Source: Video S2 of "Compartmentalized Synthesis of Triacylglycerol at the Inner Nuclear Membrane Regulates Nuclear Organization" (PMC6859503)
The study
The authors work with budding yeast (Saccharomyces cerevisiae) and Lro1, an enzyme that makes the storage fat triacylglycerol using fatty acids taken from membrane phospholipids. They ask where in the cell Lro1 sits and works as nutrients run low, and what this means for the nucleus.

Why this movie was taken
It is part of the tests of where Lro1 is active. The cells are the 4Δ strain (dga1Δ lro1Δ are1Δ are2Δ), which by itself makes no neutral lipids or lipid droplets, with Lro1 put back under its own promoter on a low-copy plasmid, as the only source of triacylglycerol. Lro1 itself is not labelled. Green is Faa4-GFP, used here to show lipid droplets; red is Nop1-RFP, a nucleolar reporter. Cells were grown to post-diauxic shift phase (glucose running out) and imaged live on agar pads by confocal microscopy. Single two-colour panel, one image every 30 s, played at 3 images per second; printed clock (h:mm:ss) from 0:00:30 to 0:15:00. Scale bar 3 µm.

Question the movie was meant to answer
Where are the lipid droplets relative to the nucleolus in these cells, and does this change over time?

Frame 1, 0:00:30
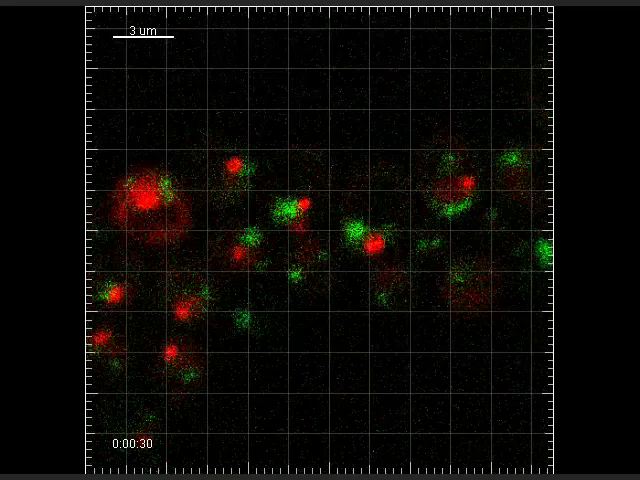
These starving yeast cells are storing fat through one enzyme, Lro1, which moves a fatty acid from a membrane phospholipid onto diacylglycerol to make triacylglycerol. Lro1 is anchored in the ER, which is continuous with the nuclear envelope, so it could work at either membrane and consume phospholipid there. Triacylglycerol collects between the membrane leaflets and buds out as a droplet, where Faa4, a fatty acyl-CoA synthetase, can bind. Nop1 marks the nucleolus, the site of ribosome production, which in yeast lies against one side of the nuclear envelope. The movie therefore asks whether droplets associate with the membrane over the nucleolus, and whether they stay there.

Droplets are already present, so Lro1 has probably supplied the triacylglycerol, since the parent strain makes none. In many cells Nop1 is a single compact spot, and several have a Faa4 cluster touching or immediately beside it. The match is incomplete: one cell has an Faa4 arc along the weak nuclear Nop1 signal, mostly away from its nucleolus, and other clusters have no nucleolus in view. In two central cells the nucleolus sits at a narrow junction with a smaller cell, probably a bud, which holds a weak Nop1 haze and its own small droplets; those droplets lie about 3 µm from the nucleolus, too far to border a single round nucleus about 2 µm wide. One large cell has Nop1 spread widely, perhaps because it is unhealthy or overexpressing the reporter. The clusters are too blurred to count droplets, and a single time point cannot distinguish attachment from chance proximity.

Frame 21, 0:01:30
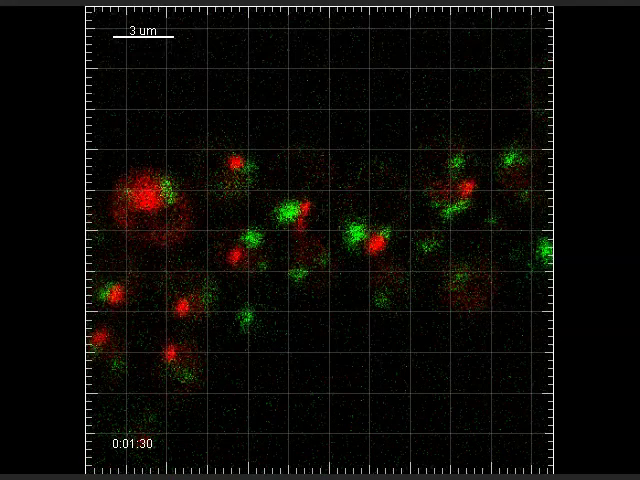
The droplet–nucleolus pairs hold together over this first minute, which favours a lasting association over chance passing, although a minute is short. In the central cells the bright Faa4 clusters stay beside the same Nop1 spots while both shift only a fraction of a micrometre. A free droplet that small would be expected to wander more, so the droplets are probably held by the ER or nuclear envelope, or simply confined by crowded cytoplasm in starving cells.

The contact is not rigid. In one cell the nucleolus shifts slightly away from its neighbouring Faa4 cluster, and in another Nop1 becomes more elongated, probably as the nucleus turns or the focus changes. The cell with the Faa4 arc still has a nearly unbroken band of droplet signal along its nucleus, so that arrangement also lasts the minute. No cluster clearly forms or disappears, so the movie shows droplet position here rather than new fat synthesis.

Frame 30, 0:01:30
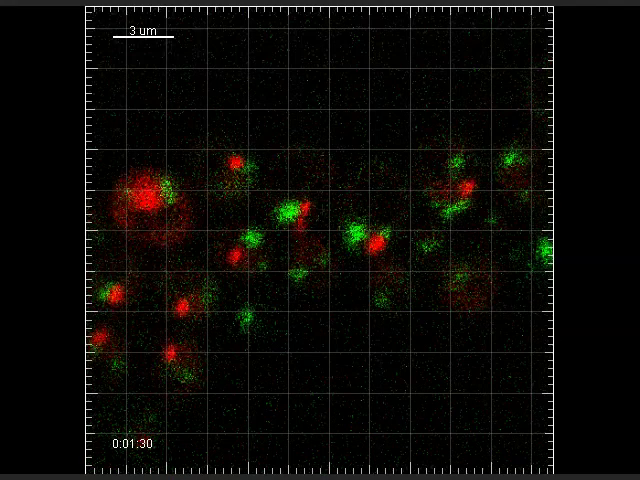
No biological time passes here: the clock stays at 0:01:30 and every cell is unchanged, because the same image is being shown again. The lack of movement therefore adds nothing to the case that droplets are held beside the nucleolus.

The same time point does show how varied the arrangement is. In one central cell the nucleolus has a large Faa4 cluster on one side and a smaller one on another, so more than one droplet group can probably sit around a single nucleolus. In a cell lower in the group, the faint Faa4 signal lies across the weak nuclear Nop1 haze from the compact nucleolus. Droplets in these cells thus often neighbour the nucleolus but are not restricted to it, which would fit Lro1 making fat at the ER or elsewhere on the nuclear envelope as well.

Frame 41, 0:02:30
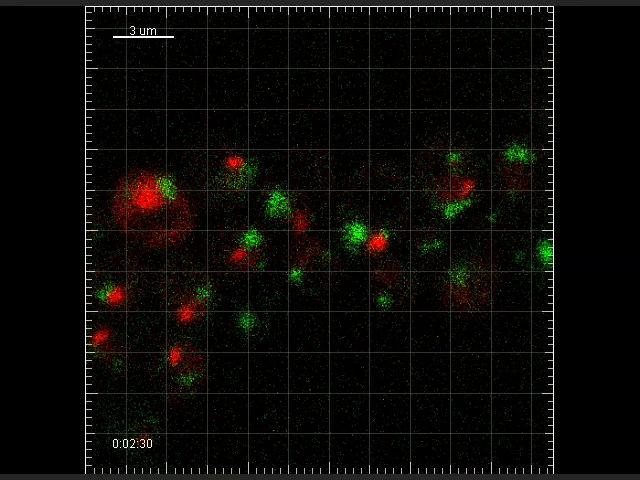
The upper central cell's droplets and nucleolus first move together and then lose their visible contact. By 0:02:00 the large Faa4 cluster and the nucleolus have both shifted the same way within the cell, by about 0.6 and 0.4 µm, while neighbouring cells and the droplets in the smaller joined cell stay put. That fits droplets linked to the nuclear envelope and carried along as the nucleus shifts. By 0:02:30 the upper end of the nucleolus, the part that touched the droplets, has dimmed, and the remaining Nop1 spot lies lower, with a gap between the two. The nucleus has probably turned, taking that end of the nucleolus out of focus, though a short slide of the droplets along the envelope or ER could add to it. Without a membrane marker these cannot be told apart.

Elsewhere the pairing persists. The neighbouring central nucleolus keeps both its large and small Faa4 clusters, and another nucleolus shifts slightly closer to its droplets. Simple crowding explains the joint shift less well than a physical link does, although one such move is weak evidence.

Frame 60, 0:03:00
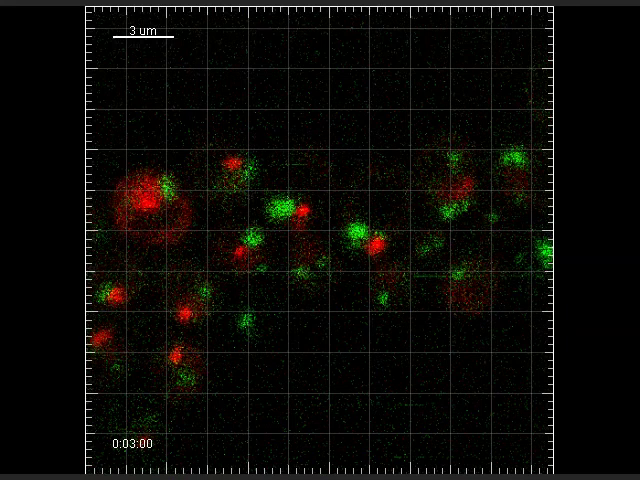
The upper central cell's droplets and nucleolus are visibly in contact again after only 30 s. Its Nop1 signal has gone from a dim smear to a compact, bright spot about 0.5 µm away, and the Faa4 cluster, now broader, reaches it. The nucleus has probably turned or shifted and brought the nucleolus back into the focal plane, so much of the earlier gap was a focus effect. The quick return favours droplets that stay linked to the nuclear envelope or adjoining ER, though a crowded cytoplasm could also keep them close.

The two neighbouring central nucleoli keep their large Faa4 clusters. In a cell to the right, Nop1 becomes more diffuse while droplets remain beside it, so droplets can hold their place as the nucleolus's appearance changes. The broader cluster need not mean new fat: several droplets moving into view would look the same.

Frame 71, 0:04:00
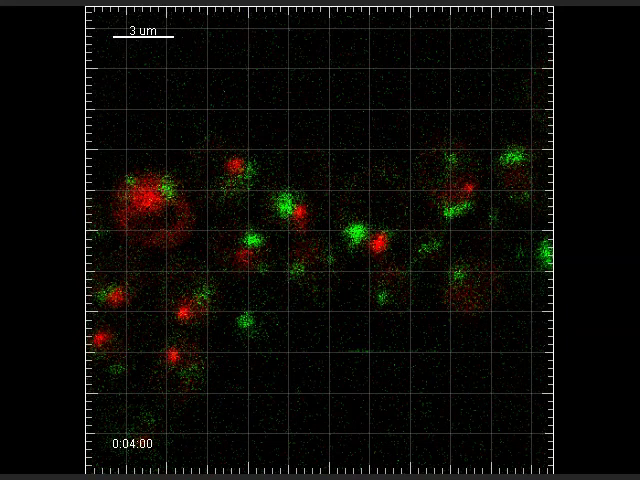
The droplet–nucleolus pairing in the central cells survives another minute of small movements. The cluster that recently rejoined its nucleolus narrows again but keeps touching it, so its earlier broadening was reversible: droplets were probably regrouping or passing through the focal plane rather than gaining fat. In the cell just below and to its left, Nop1 goes from a compact spot to a diffuse patch while the Faa4 cluster stays against it, probably because the nucleus turned. The third central nucleolus keeps its large cluster close by, but the small second one is now barely detectable.

In a cell on the right, Faa4 now forms a more continuous band about 1.4 µm long beside the weak nuclear Nop1 signal, while the compact Nop1 spot lies nearer the opposite side. That fits several droplets lined up along the nuclear envelope or nearby ER, so nuclear contact probably extends beyond the nucleolar region. Without a membrane marker, though, attachment remains unproven.

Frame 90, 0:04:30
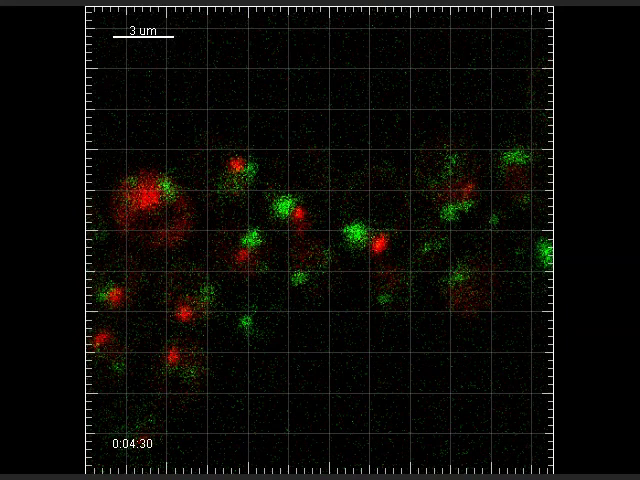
The droplet band in the cell on the right loosens within 30 s into a larger Faa4 cluster and a smaller neighbour, still bordering the weak nuclear Nop1 signal. This supports separate droplets lined up beside the nucleus rather than one continuous structure. The compact Nop1 spot there fades into a diffuse patch, so nuclear turning or a small focus change probably contributes.

The three central nucleoli keep their large Faa4 clusters, with almost no change in spacing in two of them. In the third, Nop1 condenses again from a patch to a small spot with droplets still against it, so its earlier spreading was reversible and probably reflected orientation rather than nucleolar disassembly.

Smaller droplet groups are more mobile. In the smaller cell joined to the upper central cell, probably its bud, a group beyond the weak Nop1 haze shifts about 0.4 µm farther out and tightens. The large nucleolus-side clusters may be better anchored, or may simply move less because of their size.

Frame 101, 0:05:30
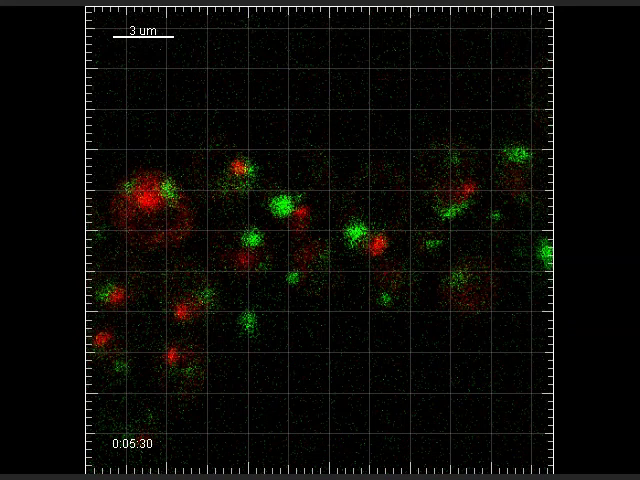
The droplets in the cell on the right line up along the nucleus again. Its two Faa4 clusters rejoin by 0:05:30 into a curved band following the edge of the weak nuclear Nop1 signal, while Nop1 condenses to a spot toward the opposite side, though the nearer end of the band comes within about 0.3 µm of it. The repeated loosening and re-forming along a curve suggests that droplets slide along the nuclear envelope or adjoining ER, although small focus changes could add to it. This remains the clearest sign of nuclear contact extending beyond the nucleolus.

The central cells keep their large clusters nearly still, even as two of their nucleoli dim. In one, Nop1 fades to a diffuse patch and its centre moves about 0.15 µm from the droplets, so the nucleus can apparently shift slightly without carrying them along. By contrast, a smaller group in the bud-like cell joined to the upper central cell tightens and moves about 0.3 µm sideways, again suggesting greater mobility. An isolated cluster grows larger, probably because more droplets entered focus; new fat synthesis is not shown.

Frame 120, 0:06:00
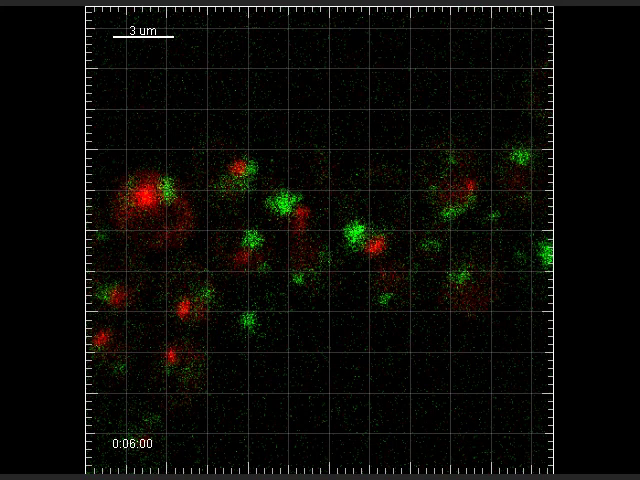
The large droplet clusters stay beside their nucleoli for another 30 s, while the shape of each partner changes. In the upper central cell, the Faa4 cluster loosens from a compact ball into a broader, uneven patch, and Nop1 stretches from a spot into a short band leading away from it toward the narrow junction with the smaller cell, still close at one end. The droplets have probably spread apart or come into view as the nucleus turned, so the pairing survives some rearrangement on both sides. In the smaller cell, the droplet group shrinks and shifts about 0.3 µm, again more mobile than the large cluster.

In the cell on the right, the curved droplet band persists on the far side of the nucleus from the compact Nop1 spot, so contact near the nucleus away from the nucleolus lasts beyond a single image. The isolated cluster that had enlarged is now slightly smaller, which is too small a change to read as fat breakdown. In the large, possibly unhealthy cell, the smaller of two Faa4 patches beside Nop1 dims, probably by leaving focus.

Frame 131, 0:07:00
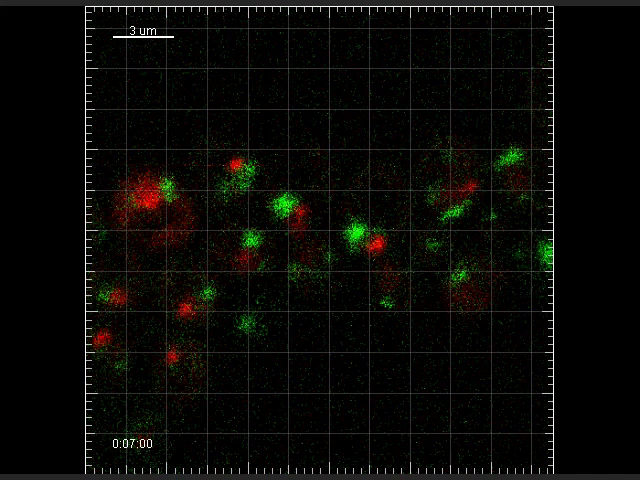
The largest droplet clusters keep their nucleolar neighbours through another minute, while smaller groups keep rearranging. In the upper central cell, the Faa4 cluster is still broad at 0:06:30 but rounds up again by 0:07:00, with Nop1 still close to its edge. Its spreading was therefore reversible, probably through droplets regrouping or the nucleus turning. In the smaller cell joined to it, the droplet group loses its compact form within 30 s and becomes faint, scattered signal; its droplets have dispersed or left focus.

In the cell on the right, the droplet band tightens into a straighter line, still across the nucleus from the compact Nop1 spot, so this arrangement away from the nucleolus is also lasting. In the cell above and to its right, the Faa4 cluster stretches over the last 30 s into a band about 1.2 µm long beside the weak Nop1 signal. Droplets may be spreading along the nuclear envelope or nearby ER there too, though other droplets entering focus could look similar. Nucleolar contact is thus persistent in some cells but not the only stable position.

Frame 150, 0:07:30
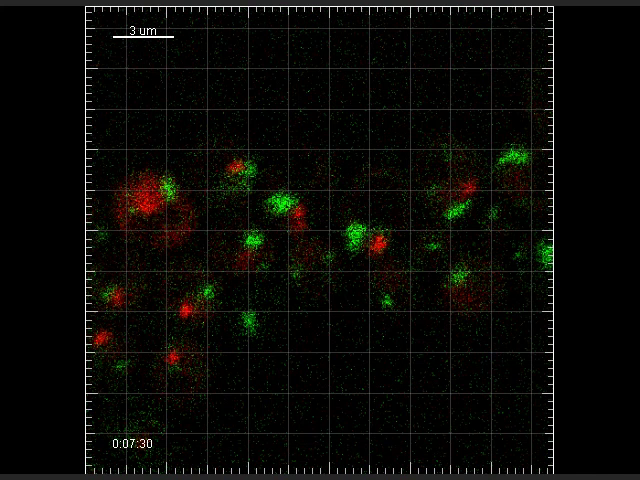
The droplet clusters change shape but keep their nucleolar neighbours for another 30 s, so the association tolerates repeated rearrangement. In the upper central cell, the Faa4 cluster widens again, to about 1.7 µm, while Nop1 still touches one end. This second round of widening after rounding up fits several droplets shuffling within a group, or the group turning. In the next central cell, the cluster lengthens along its nucleolus-facing side, with Nop1 still close by.

In the cell near the large, possibly unhealthy one, the looser part of the Faa4 signal fades and the brightest part now lies against Nop1, which dims. Droplets may have gathered there, or the nucleus may have tilted.

On the right, the straight band persists away from the compact Nop1 spot. In the cell above it, the Faa4 band now arches over the weak Nop1 signal, which strengthens the case for droplets following the nuclear envelope or adjoining ER, though no membrane is visible.

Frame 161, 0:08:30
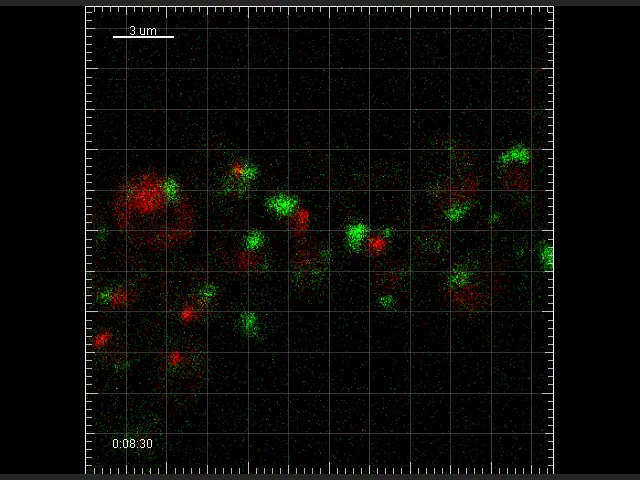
The large droplet clusters still hold their nucleolar positions after another minute, while the smaller groups again prove changeable. In the upper central cell, the Faa4 cluster briefly extends a short projection over the nucleolus at 0:08:00, then draws back into a compact oval with Nop1 still at its edge. One or a few droplets probably shifted within the group.

In the smaller cell joined to it, the faint droplet signal gathers into an arc along the outer edge of the weak Nop1 haze, then blurs into a patch within 30 s. These droplets had therefore probably dispersed or left focus rather than been lost. If the haze is nucleoplasm, the arc fits droplets along the nuclear envelope or adjoining ER, whether of the bud's own nucleus or of one nucleus reaching through the neck. In the neighbouring central cell, a small second cluster is visible beside the nucleolus again by 0:08:30, so its earlier dimming need not mean that its fat was consumed.

On the right, Nop1 fades from a spot to haze while the droplet band shortens but stays beside the nucleus, probably as the nucleus turns.

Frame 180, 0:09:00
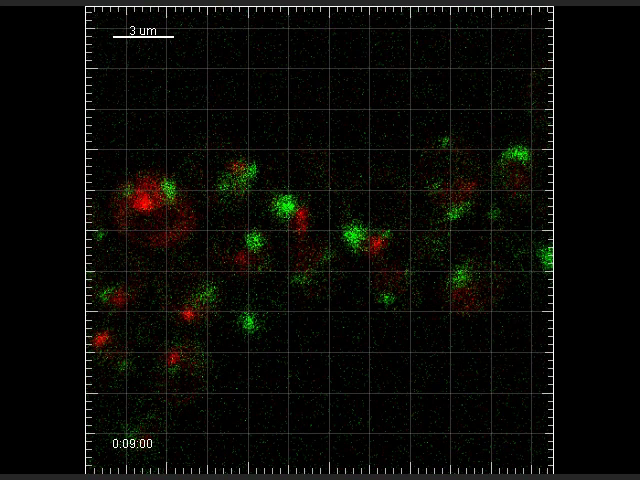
The droplets in the smaller cell joined to the upper central cell line up along the haze there again, from a blurred patch to a thin arc around the outer side of the weak Nop1 signal. This is the second such arc in about a minute, which makes a curved surface such as the nuclear envelope or adjoining ER a more likely guide than random scatter. Focus shifts could still help reveal it. Any nucleolus belonging to that haze is out of focus, so the arc does not show how far these droplets are from nucleolar membrane. The large cluster in the upper central cell only rounds up, with Nop1 still at its edge.

The other large central clusters also keep their nucleoli, although one loosens slightly and its neighbour's Nop1 dims. In the cell near the large, possibly unhealthy one, Nop1 fades while Faa4 spreads into a slanting band beside it, so that droplet group was only temporarily compact. In the large cell, Nop1 sharpens into a bright spot within its broader patch, and a faint second Faa4 patch is visible again, which supports its earlier loss being a focus effect rather than fat breakdown.

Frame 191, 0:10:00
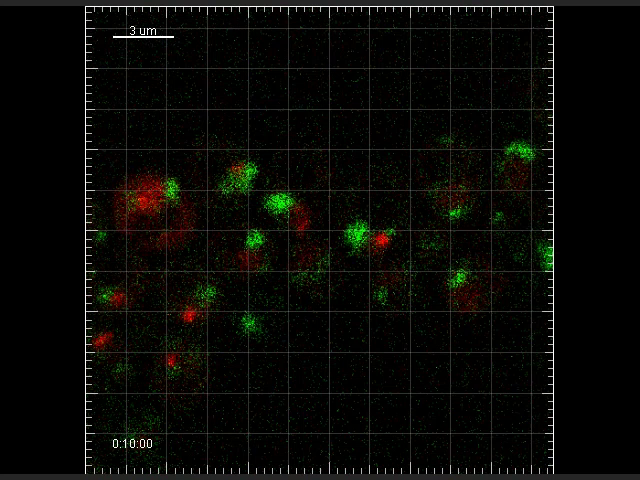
The large droplet clusters remain beside their nucleoli for another minute, even as the nucleoli shift. In one central cell, the Faa4 cluster and nucleolus both move the same way, by roughly 0.2 and 0.3 µm, and the small second cluster stays on the nucleolus's other side. That fits the nucleus and its droplets being displaced together, although drift of the whole cell could contribute. In the upper central cell, the large cluster stretches away from the nucleolus but still comes close at one end, while Nop1 dims and broadens. The third nucleolus slides about 0.3 µm beneath a nearly stationary cluster, so that contact is loose.

In the smaller cell joined to the upper central cell, the arc scatters by 0:09:30, then partly re-forms along the same edge by 0:10:00, which again favours a membrane-guided path. In the cell near the large one, total Faa4 signal rises by about 15% and its two parts join into one broad patch beside the dimming nucleolus, so more droplet material has entered the plane or gathered there. In the uppermost right-hand cell, the droplets still arch over the weak Nop1 signal, while in its neighbour the Faa4 band shrinks to a small spot, through regrouping or loss of focus. No droplet group clearly moves from one site to the other.

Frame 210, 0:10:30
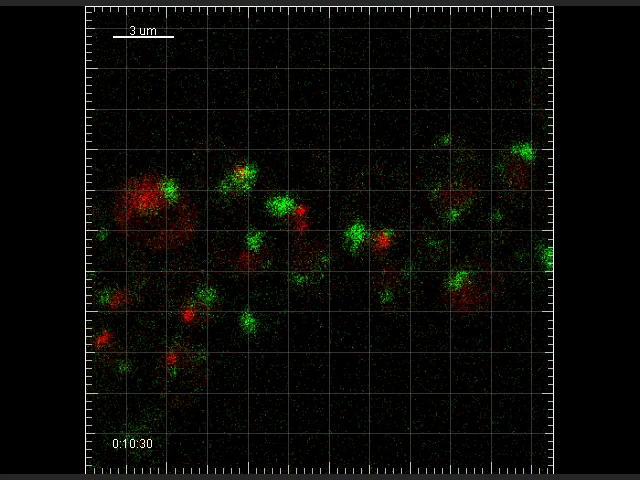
The nucleoli change appearance most over these 30 s, while the large droplet clusters beside them barely move. In the upper central cell, Nop1 goes from a dim, broad smear to a brighter two-lobed band, and its brightest lobe touches the Faa4 cluster. The nucleolus has probably turned back into focus, so its earlier dimming was not disassembly. In the smaller joined cell, the droplets again trace a thin, broken arc, keeping to the same edge, as expected if the nuclear envelope or adjoining ER guides them.

In the cell near the large, possibly unhealthy one, Nop1 brightens and now overlaps the Faa4 signal. Droplets probably lie above or below the nucleolus; overlap in one plane does not show that they are inside the nucleus.

Not every droplet group is steady. In the uppermost right-hand cell, the arch contracts to a compact cluster at one end, so droplets there have regrouped or partly left focus.

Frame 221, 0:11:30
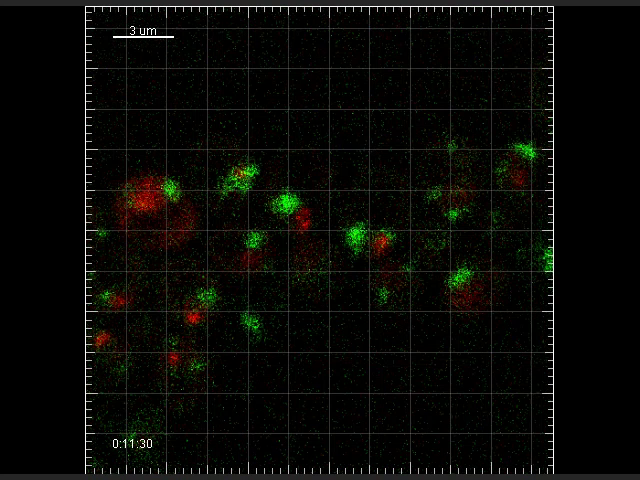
The large droplet clusters keep their nucleolar neighbours for another minute, while smaller groups elsewhere gather and scatter. In the upper central cell, the Faa4 cluster rounds up and shifts about 0.3 µm toward the nucleolus's side. Nop1's two lobes merge into one short band that still lies near the cluster at its upper end. In the smaller joined cell, the thin arc first condenses into a spot with a fainter patch beside it, then fades to scattered signal by 0:11:30. The membrane-following arrangement there is therefore recurrent rather than stable, though loss of focus contributes.

In the cell near the large one, the Faa4 patch now covers most of the overlapping nucleolus, and its total signal is nearly twice that at the start. Gathering, rotation into the plane and new fat would all look like this.

In the lowest cell with a clear nucleolus, a compact Faa4 spot appears across the weak nuclear Nop1 haze by 0:11:00 and dims within 30 s, too briefly to argue for new fat. Just above it, the nucleolus slides about 0.3 µm beneath a nearly still cluster, again suggesting loose contact. In the uppermost right-hand cell, the cluster stays compact while faint droplet signal returns along the nucleus's side, so its earlier arch had probably regrouped or partly left focus.

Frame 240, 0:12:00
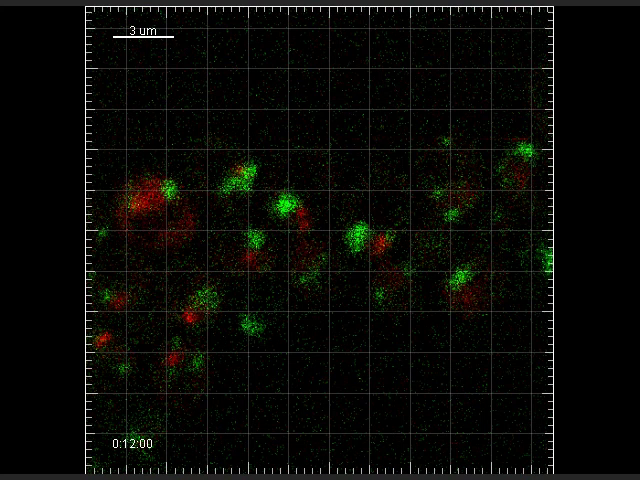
The scattered droplets in the smaller cell joined to the upper central cell gather again within 30 s, into a slanting patch at the outer edge of the weak Nop1 haze. Their repeated return to this edge strengthens the case for a surface, probably the nuclear envelope or adjoining ER, that keeps them nearby; it also means that their last fading was dispersal or loss of focus, not fat breakdown. In the upper central cell itself, the large Faa4 cluster stays put while Nop1 narrows into a thin band still touching it, probably as the nucleolus turns.

The other large central clusters keep their nucleoli, and in one Nop1 condenses from a dim patch beneath nearly still droplets. Lower down, a Faa4 cluster becomes looser as its nucleolus shifts about 0.2 µm outward, yet the two stay close. In the cell near the large one, Faa4 looks more continuous and Nop1 dims at its edge, so their earlier overlap probably depended on tilt or focus.

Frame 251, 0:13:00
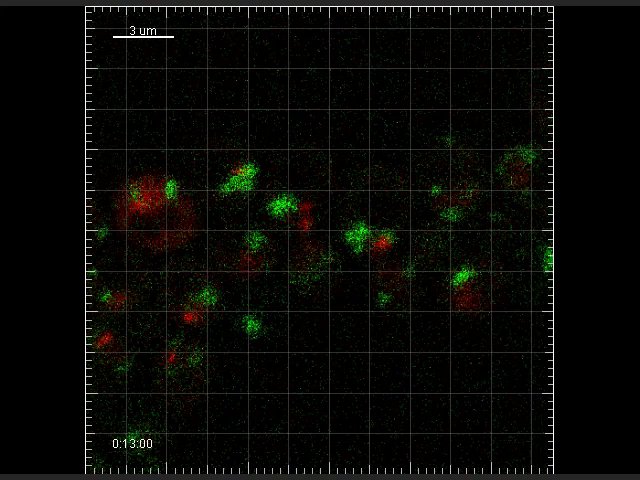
The nucleolus of the upper central cell changes outline beside its droplets, and contact becomes intermittent. Nop1 goes from a thin band to a spot lying about 0.7 µm from the edge of the Faa4 cluster at 0:12:30, joined to it only by faint signal. By 0:13:00 it has two lobes about 0.8 µm apart, the upper one near the cluster's edge. A similar two-lobed form appeared at 0:10:30, so this is probably one folded or elongated nucleolus seen at different tilts rather than a nucleolus dividing. In the smaller joined cell, the droplets form a slanting arc, then scatter again within 30 s.

In the uppermost right-hand cell, the compact cluster dims and spreads back into an arch over the weak Nop1 signal. That recurrence favours droplets regrouping along the nuclear envelope or adjoining ER, though focus may contribute. The lower loose cluster tightens again, still close to its nucleolus. Nucleolar contact and other perinuclear positions therefore persist side by side, with no clear transfer between them.

